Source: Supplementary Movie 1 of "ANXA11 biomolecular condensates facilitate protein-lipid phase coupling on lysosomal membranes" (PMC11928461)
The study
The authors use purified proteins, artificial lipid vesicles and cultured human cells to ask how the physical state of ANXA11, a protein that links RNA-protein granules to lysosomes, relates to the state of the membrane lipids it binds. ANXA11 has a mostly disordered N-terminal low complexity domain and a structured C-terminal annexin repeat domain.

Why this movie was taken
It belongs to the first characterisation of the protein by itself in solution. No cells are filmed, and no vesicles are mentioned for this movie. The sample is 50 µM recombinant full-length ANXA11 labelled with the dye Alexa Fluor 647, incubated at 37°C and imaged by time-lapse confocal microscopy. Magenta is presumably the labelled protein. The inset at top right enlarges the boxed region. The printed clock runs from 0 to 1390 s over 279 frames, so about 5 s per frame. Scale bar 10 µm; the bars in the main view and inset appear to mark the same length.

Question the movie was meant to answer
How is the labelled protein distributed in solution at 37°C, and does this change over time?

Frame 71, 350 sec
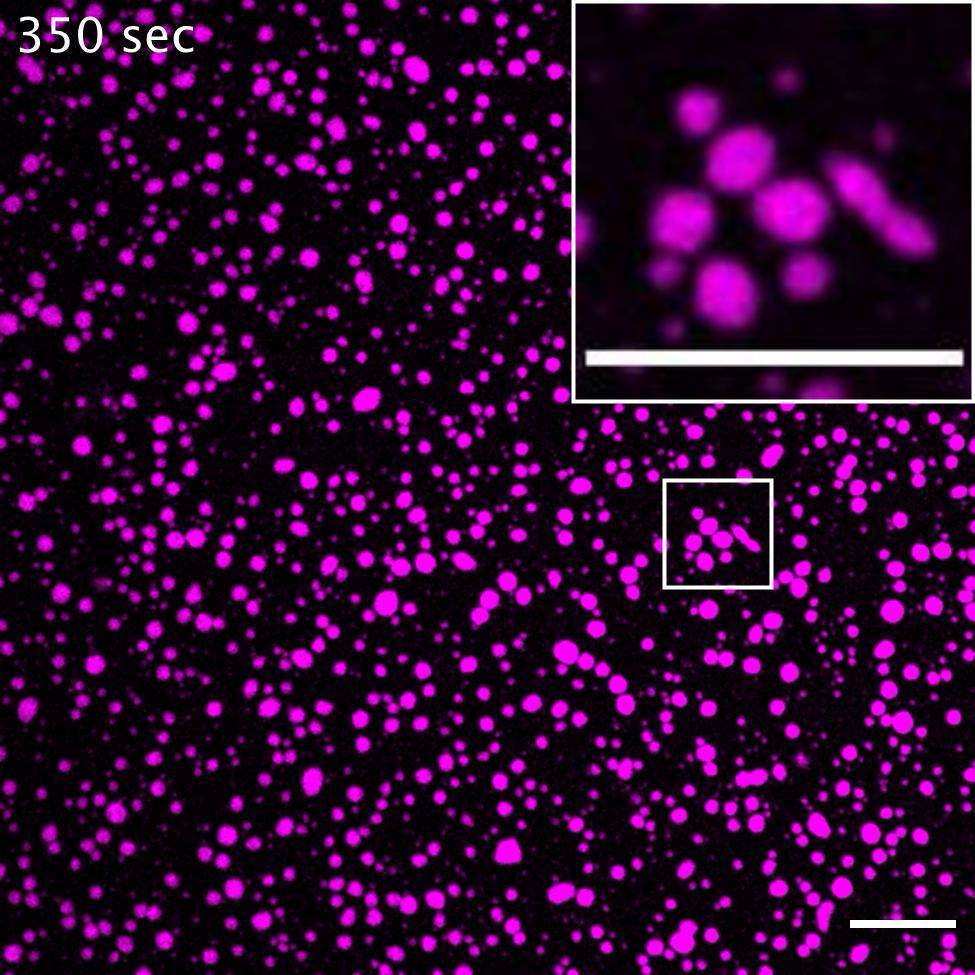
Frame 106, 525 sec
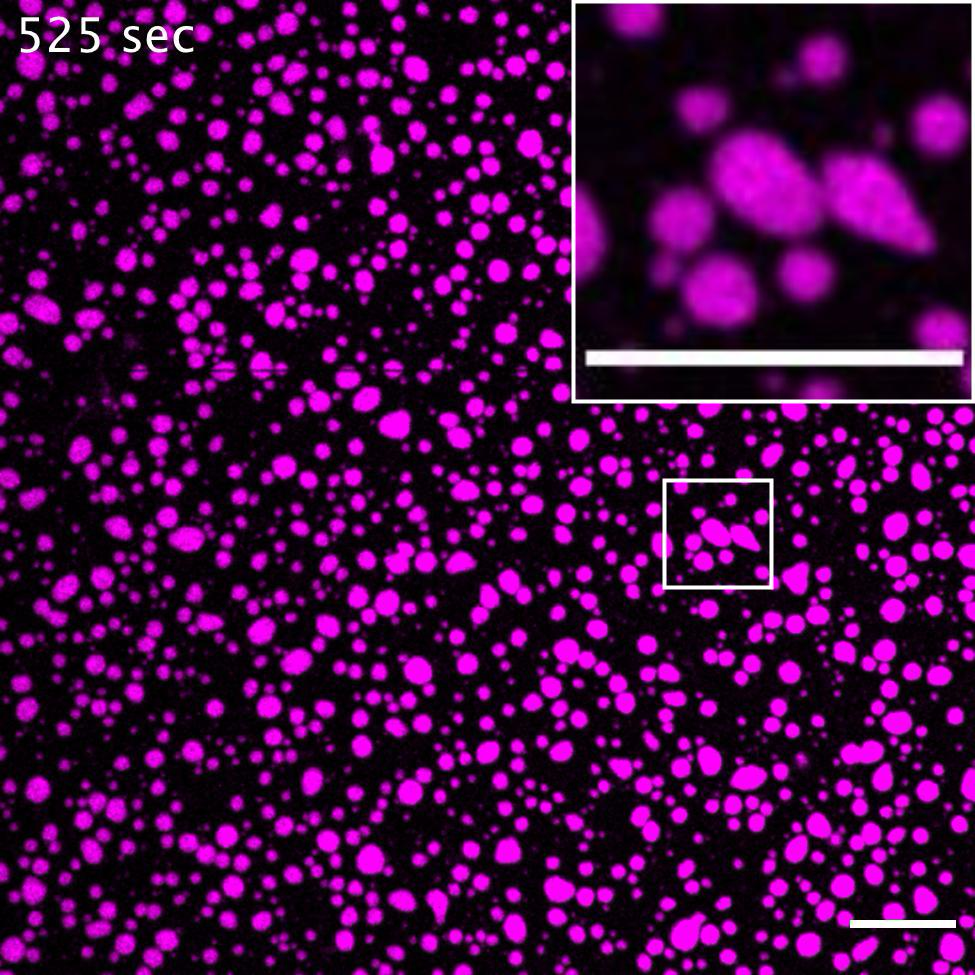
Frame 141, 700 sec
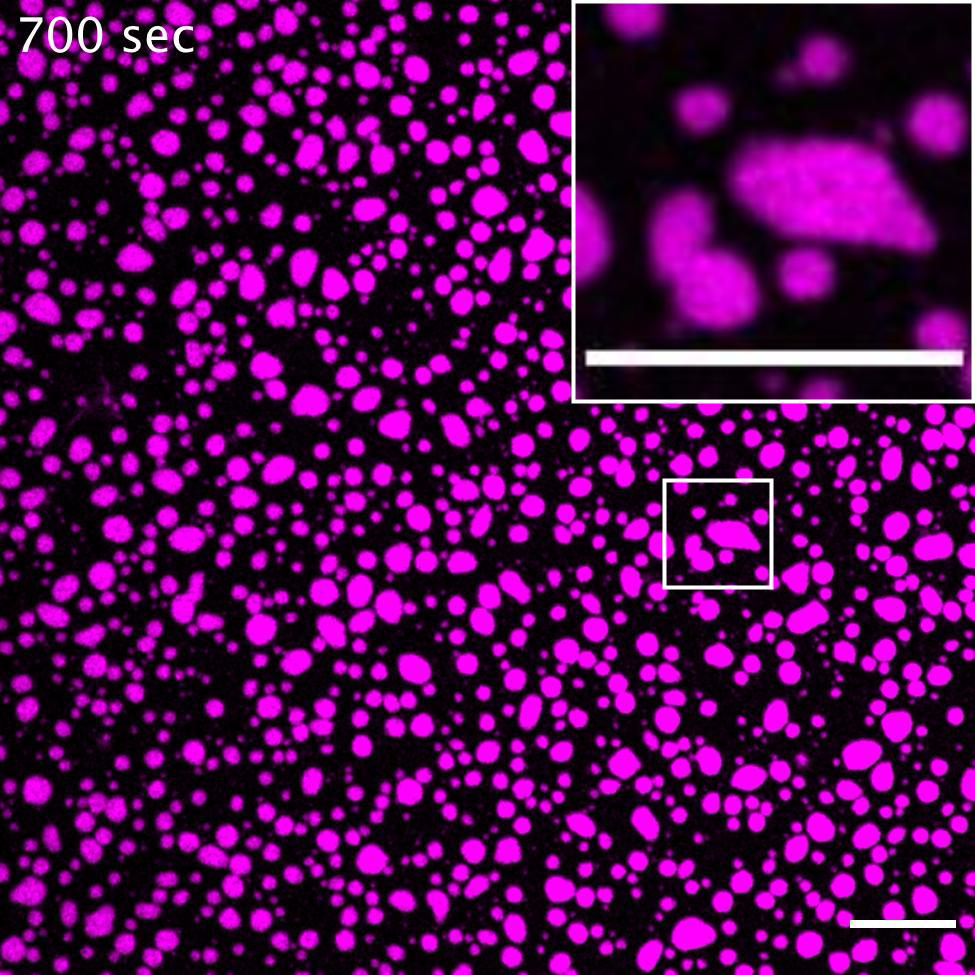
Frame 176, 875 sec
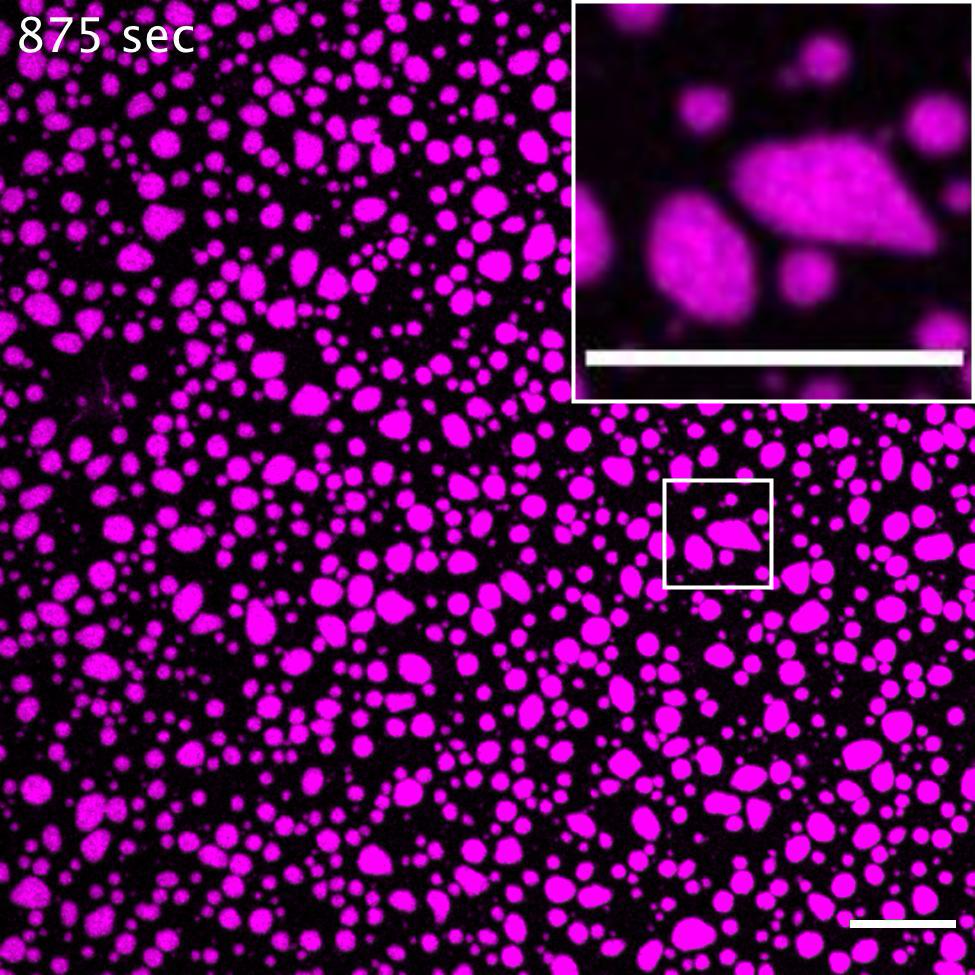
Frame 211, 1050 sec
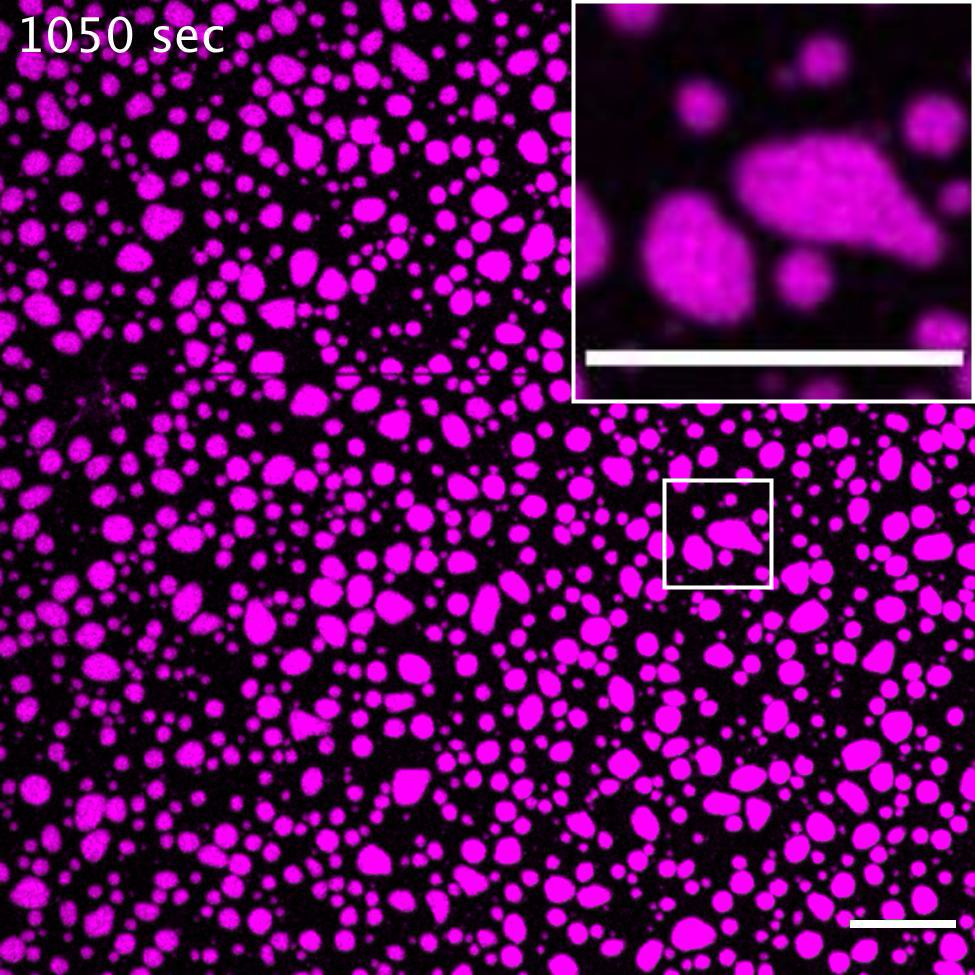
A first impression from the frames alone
A single branched, labelled structure slowly brightens and does not round up. Seen: a faint structure with thin arms is traceable from about 180 s, plain by about 700 s, and still brightening at 1390 s while nearby droplets hold their size and the solution stays dim. Known: a liquid with surface tension would retract thin arms, and the isolated ANXA11 N-terminal domain is reported to form fibrils from condensates over a longer time. Inference: either full-length ANXA11 (perhaps seeded) is assembling as a fibre at the glass or from the dilute phase, or a contaminating fibre is collecting protein or free dye. Steady gain while droplets are static would mean a second sink for the protein. There is only one example, so its identity is uncertain.

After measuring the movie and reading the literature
A lone branched body brightens among protein droplets
In one movie of ANXA11 droplets, a single faint branched body (1 of 1 seen) shows up at about two minutes, stays fixed and keeps gaining labelled protein without rounding up while few new droplets appear around it, but the movie cannot tell protein fibres from coated debris.

What this movie cannot tell comes first: it has no amyloid stain, no protein-free, dye-only or filtered control, no depth information and no second example. One body in one movie is all there is, so its chemical identity is open.

The observation itself holds up. Near the left edge, a branched body with thin arms and a dim web is clearly present. Its upper arm rises from 15 to 78 grey levels between frames 37 and 271 while droplet-free boxes stay at 7-9. A mask chosen by geometry alone gains more than all 40 control gaps (8.6 against at most 5.8). The image does not drift, the rise is smooth and the ridge keeps its place within a pixel. It does not round up, so part of it is solid or held by something solid (inference). No comparable second body was found, though thin ones could hide beneath droplets.

Two details change the story. First, the web appears earlier than reported and abruptly: it steps by 8 levels at frame 25, about 120 s, and none of 119 control boxes steps by even 5. Against a single arrival, the upper arm shows no such step and rises gradually. After about frame 110 I see brightening on a fixed frame; earlier lengthening is not excluded. Second, few droplets arrive nearby later on. After frame 40, two appear within 50 px, against 7-21 in 18 separate control discs, and none of 252 positions matched for early coverage and late gaps was as low. Within 40 px the margin is narrow: one against 2-14. Before frame 40 arrivals were ordinary.

My best reading, at about even odds, is that a preformed fibrous body settled, stuck, collected labelled protein and kept droplets from landing. Fibres growing in place are less likely: the isolated N-terminal domain needs about 1.6 h to half-maximal amyloid signal, and full-length fibrils were made by 72 h of shaking. Two touching droplets shrink while others grow, so feeding is not shown. A sticky glass patch remains possible.

The paper does not mention the body. It uses the movie for condensate formation and argues against aggregation from bulk infrared spectra, which would not detect one rare object (inference). Its solution micrographs show only droplets. The closest precedent is hnRNPA1 starbursts, which often emerge from above the surface and grow as surface droplets are depleted, over hours. A z-stack with an amyloid dye and freshly filtered protein would settle the question.

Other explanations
1. ANXA11 fibres nucleating and growing in place (0.25). For: gradual upper-arm rise, continuing gain, two touching droplets shrink, the isolated N-terminal domain forms amyloid. Against: web step at 2 min, fixed ridge later, reported half-time about 1.6 h for the isolated domain, full-length fibrils made by 72 h shaking.
2. Scratch or sticky/non-wetting glass patch gathering protein (0.2). For: immobile, few arrivals. Against: web steps on at frame 25; arrivals ordinary before frame 40 (small counts: 2 against 2.4).
3. Focus drift, scaling or compression (0.03). Against: gap signal flat, image shift at most 0.25 px.
4. Small droplets landing and pinning on it (0.02 alone; may contribute). Bright beads lie on the arms and a blob appears with the web step, but the later rise is smooth.
Selection caveat: thin bodies show only in gaps, so others may be hidden. Matching controls for a late gap still left 0 of 252 positions as arrival-poor, so this alone does not explain it.

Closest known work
Nearest, opened at passages: PMC13113973, hnRNPA1 prion-like-domain starbursts; nuclei often emerge from above the wetted surface and surface-bound droplets are depleted as filaments grow. Same: branched body in a droplet-poor zone. Differs: other protein, hours, amyloid dye positive, many examples, droplets actually lost rather than failing to arrive.
PMC10401653 (opened at passages): ANXA11 2-196 at 50 µM, condensates then amyloid, half-time about 1.6 h; isolated domain, 5 mM Ca.
PMC13310443 (opened at passages): full-length ANXA11 fibrils, 50 µM, 37°C, 72 h shaking.
PMC10634317 (opened at passages): full-length annexin A7 condensates and slow fibrils.
PMC10014011 (opened at passages): wild-type ANXA11 droplets reversible, D40 variants aggregate.
PMC10955470 (opened at passages): full-length ANXA11 structure, minor aggregation.
PMC10533390 (not opened, abstract opening only): fibrils at hnRNPA1 condensate interfaces.
Left as new: one fixed branched object gathering full-length ANXA11 signal within minutes, identity unknown.

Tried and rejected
Drift and focus; global brightening (gap controls flat); late step-like landings; search for similar dim structures, none comparable. A single stepwise onset for the whole body: fails, the upper arm rises gradually. Halo of droplet shrinkage: only two touching droplets shrink, others grow, and small droplets further out show no consistent change, so not claimed. Left-arm trace contaminated by neighbouring droplets, dropped. Literature search on debris in condensate imaging: nothing relevant.

